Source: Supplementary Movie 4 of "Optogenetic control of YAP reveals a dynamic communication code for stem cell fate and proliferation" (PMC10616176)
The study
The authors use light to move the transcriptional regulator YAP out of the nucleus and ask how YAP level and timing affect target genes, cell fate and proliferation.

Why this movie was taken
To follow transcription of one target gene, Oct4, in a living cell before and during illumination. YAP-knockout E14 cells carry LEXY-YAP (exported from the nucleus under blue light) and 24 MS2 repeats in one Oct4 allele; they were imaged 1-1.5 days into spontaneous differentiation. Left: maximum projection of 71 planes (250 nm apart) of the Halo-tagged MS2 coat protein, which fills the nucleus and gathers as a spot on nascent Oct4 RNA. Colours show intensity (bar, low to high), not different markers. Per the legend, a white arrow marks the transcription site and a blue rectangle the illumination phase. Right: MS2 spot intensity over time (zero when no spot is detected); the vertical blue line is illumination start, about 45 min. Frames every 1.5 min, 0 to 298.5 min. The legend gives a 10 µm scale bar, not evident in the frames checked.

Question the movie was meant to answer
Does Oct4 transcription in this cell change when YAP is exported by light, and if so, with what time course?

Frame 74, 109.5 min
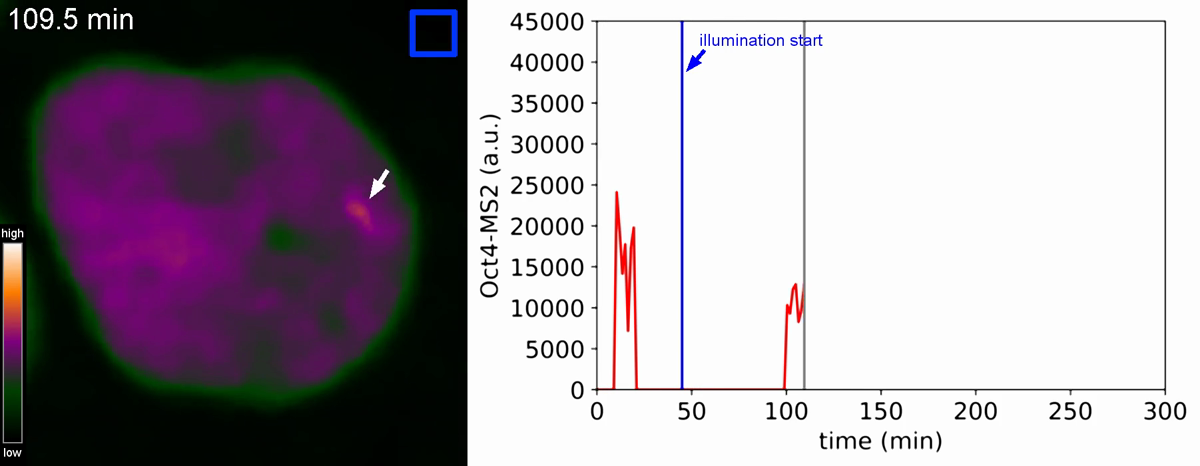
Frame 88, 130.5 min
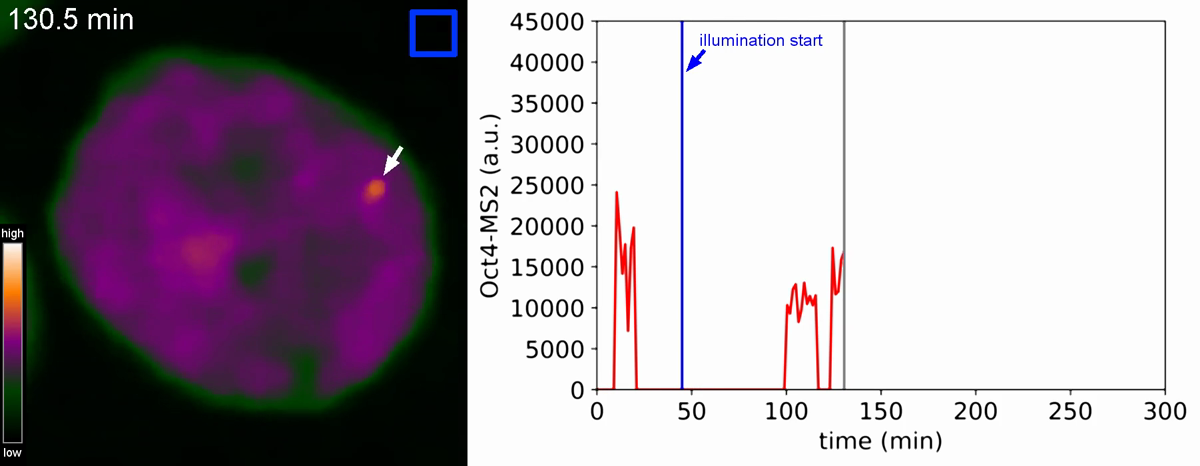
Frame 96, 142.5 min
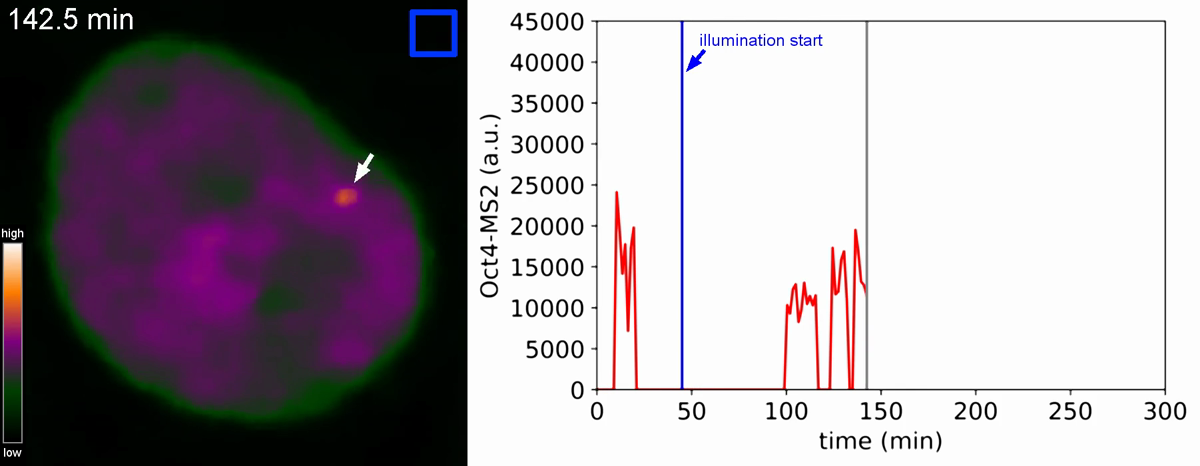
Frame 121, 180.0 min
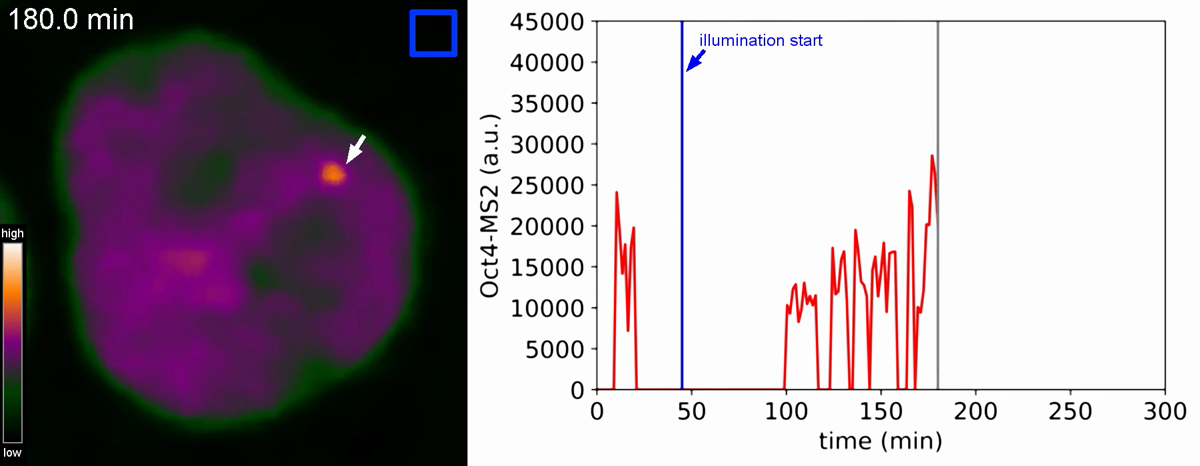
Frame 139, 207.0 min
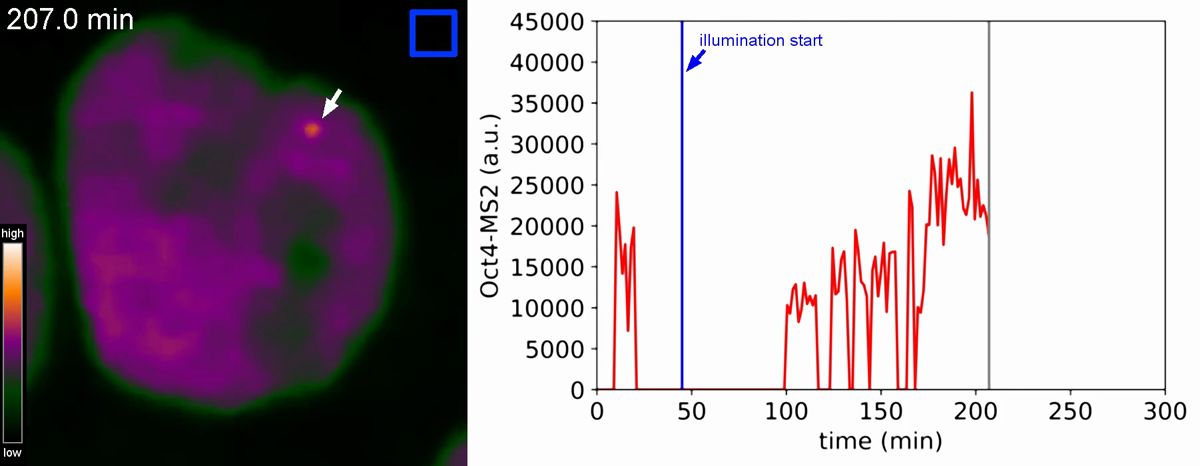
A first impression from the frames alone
Oct4 firing starts about 55 min into light, then builds stepwise from separate pulses to continuous transcription. Seen: the trace stays at zero from about 21 to 100 min, although light starts at 45 min. It then pulses at about 10,000-13,000, later 15,000-20,000, and from about 168 min holds mostly at 18,000-30,000 without returning to zero. The pre-light burst was brief and peaked near 24,000. Inference: LEXY export normally takes minutes, so a delay near an hour suggests a slow intermediate such as TEAD-bound repressor turnover, chromatin opening or an induced activator. The gaps fill before the amplitude peaks, so burst frequency and polymerase loading may change in sequence. Chance bursting in one cell with one baseline burst remains a serious rival.

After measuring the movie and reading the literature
Oct4 restarts late in light, without a staircase
In this one stem cell the Oct4 gene lights up again about 50 to 55 minutes after the light that expels YAP, close to the average delay the paper already reports, but the apparent 'separate pulses' look mostly like a spot flickering across a detection limit, because a spot is still measurable in 9 of the 11 frames plotted as gaps.

One cell, one light step, and YAP itself not shown: whether light caused this cell's Oct4 to restart cannot be tested here, nor can any mechanism. What can be tested is the shape of the response.

The plotted trace is as the reader described: a short burst before light, zero from 21 min, restart at 100.5 min, rising values, and a stretch mostly above 18,000 until about 210 min. I recovered intensity from the colour scale and followed the locus through every frame. The late restart holds: scores are low from about 27 to 93 min and climb from about 94 min, while nuclear coat protein is flat. 'Silent' means below detection only, since faint blobs appear at the nuclear edge.

The separate pulses are weaker. Using the same locus in 43 quiet frames as reference, 9 of 11 frames plotted as gaps exceed the quiet maximum, as do 65 of 65 marked frames; two gap frames do not. Gap frames are genuinely dimmer, so short pauses in initiation remain possible, hidden by RNA still being made. But a fall to zero is mostly the analysis setting undetected spots to zero. Nor do the pulses climb: there is no significant trend until the brighter stretch beginning near 174 min is included, followed by decline. The plotted values of detected spots do rise, and pixel and plotted values agree only moderately, so the projection is an imperfect check. An order of 'gaps fill, then amplitude grows' is what a threshold gives when a signal brightens.

The delay is the paper's result: YAP leaves within minutes, Oct4 responds after about 45 min for about 1.5 h, citing this movie. Fig. 4d includes the non-exported control. Fig. 5d finds mainly an early frequency increase, with amplitude not higher later. A reviewer suggested indirect control and the authors agreed it might be.

For this cell chance is an equal rival. A similarly long silence recurs later under constant light; some YAP-knockout cells keep a spot for the hour without light; cells silent in the dark rise with or without export. Its maximum comes when the population difference has largely closed.

The nearest independent work, Knirps export in fly embryos, sees reactivation in 2.5 min on average and explicitly guards against missed detections, so even the caution is known in kind. What is left is narrow: in this cell's plotted trace, most of the gaps are not empty. Whether the paper's pooled burst fits are affected is untested. Intensity measured at the tracked locus in every frame, for lit and control cells, would settle it.

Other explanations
1. Chance bursting in this cell (about 50%). For: plotted gaps of about 79 min before onset and about 58 min later (about 70 and 50 min in pixels), the later one under unchanged light; Movie 3 has YAP-knockout spots lasting the hour with no light step (3 tracks with at most one missed frame group); cells inactive in the dark rise with or without YAP export (Supplementary Fig. 8e); the example may have been chosen for its shape. Against: group difference from control in Fig. 4d. Missing test: single-cell onset times in lit and control cells.
2. Real separate bursts (about 25%). For: gap frames dimmer; frames 82 and 90 at quiet level. Against: 9 of 11 above the quiet maximum. Residual RNA could keep a spot visible through a short promoter-off period: the paper estimates about 270 s elongation at this time resolution, longer than 4 of the 5 gaps on a frame count (6, 3, 1.5, 4.5, 1.5 min), so pixels cannot exclude short promoter-off periods.
3. Frequency first, then polymerase loading (about 8%). For: a late bright stretch. Against: needs the gaps to be real; in pooled fits burst frequency rises about 3.5-fold early, amplitude only slightly (P = 0.1) and falls later.
4. Slow intermediate (repressor turnover, chromatin, induced activator): untested here. Reviewer and authors agreed that the delay might indicate indirect control.
5. Replicated locus with two close spots during the bright stretch: not resolved, cannot tell.

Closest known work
PMC10616176 (source, opened): same experiment, delay, transience and burst analysis. Left as new: only the single-cell caution that 9 of 11 plotted gap frames still hold a measurable spot.
PMC11513125 (opened), nearest independent paper: optogenetic export of the repressor Knirps with single-cell MS2 in fly embryos; mean reactivation 2.5 min, via burst frequency. Same design; much faster. It explicitly excludes loci briefly OFF through bursting or missed detections, so the detection caution is known in kind.
PMC7486942 (opened): YAP localisation resets followed by MS2 transcription of ANKRD1 and AREG, peaking over 2 h after mitosis, then decaying while YAP stays nuclear. Similar transience; activated targets, human breast cells, exit and re-entry.
PMC9636426 (opened): alpha-globin bursting in differentiating mouse cells, checked at several ON/OFF thresholds. Same threshold concern; no YAP or light.
PMC9442306, PMC11574349: search results only, not opened.

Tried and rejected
Staircase of pulses: not supported (9 of 11 gap frames above quiet maximum; no trend over frames 68-114). Earlier count of 10 of 11 against random nuclear positions: replaced, because that null was passed too often by quiet frames. Rank within the nucleus as a test: rejected as non-discriminating. Steps fitted to plotted detected values (124.5 and 175.5 min): ignore gap frames; with all frames the change points are about 174 and 193.5 min, the second downwards. Coat-protein drift, bleaching and repeated frames as cause of the rise: not supported. Arrow at frame 83: false hit of my white-pixel search, removed. Movie 3 as a light control: unsuitable (no light, 60 min).

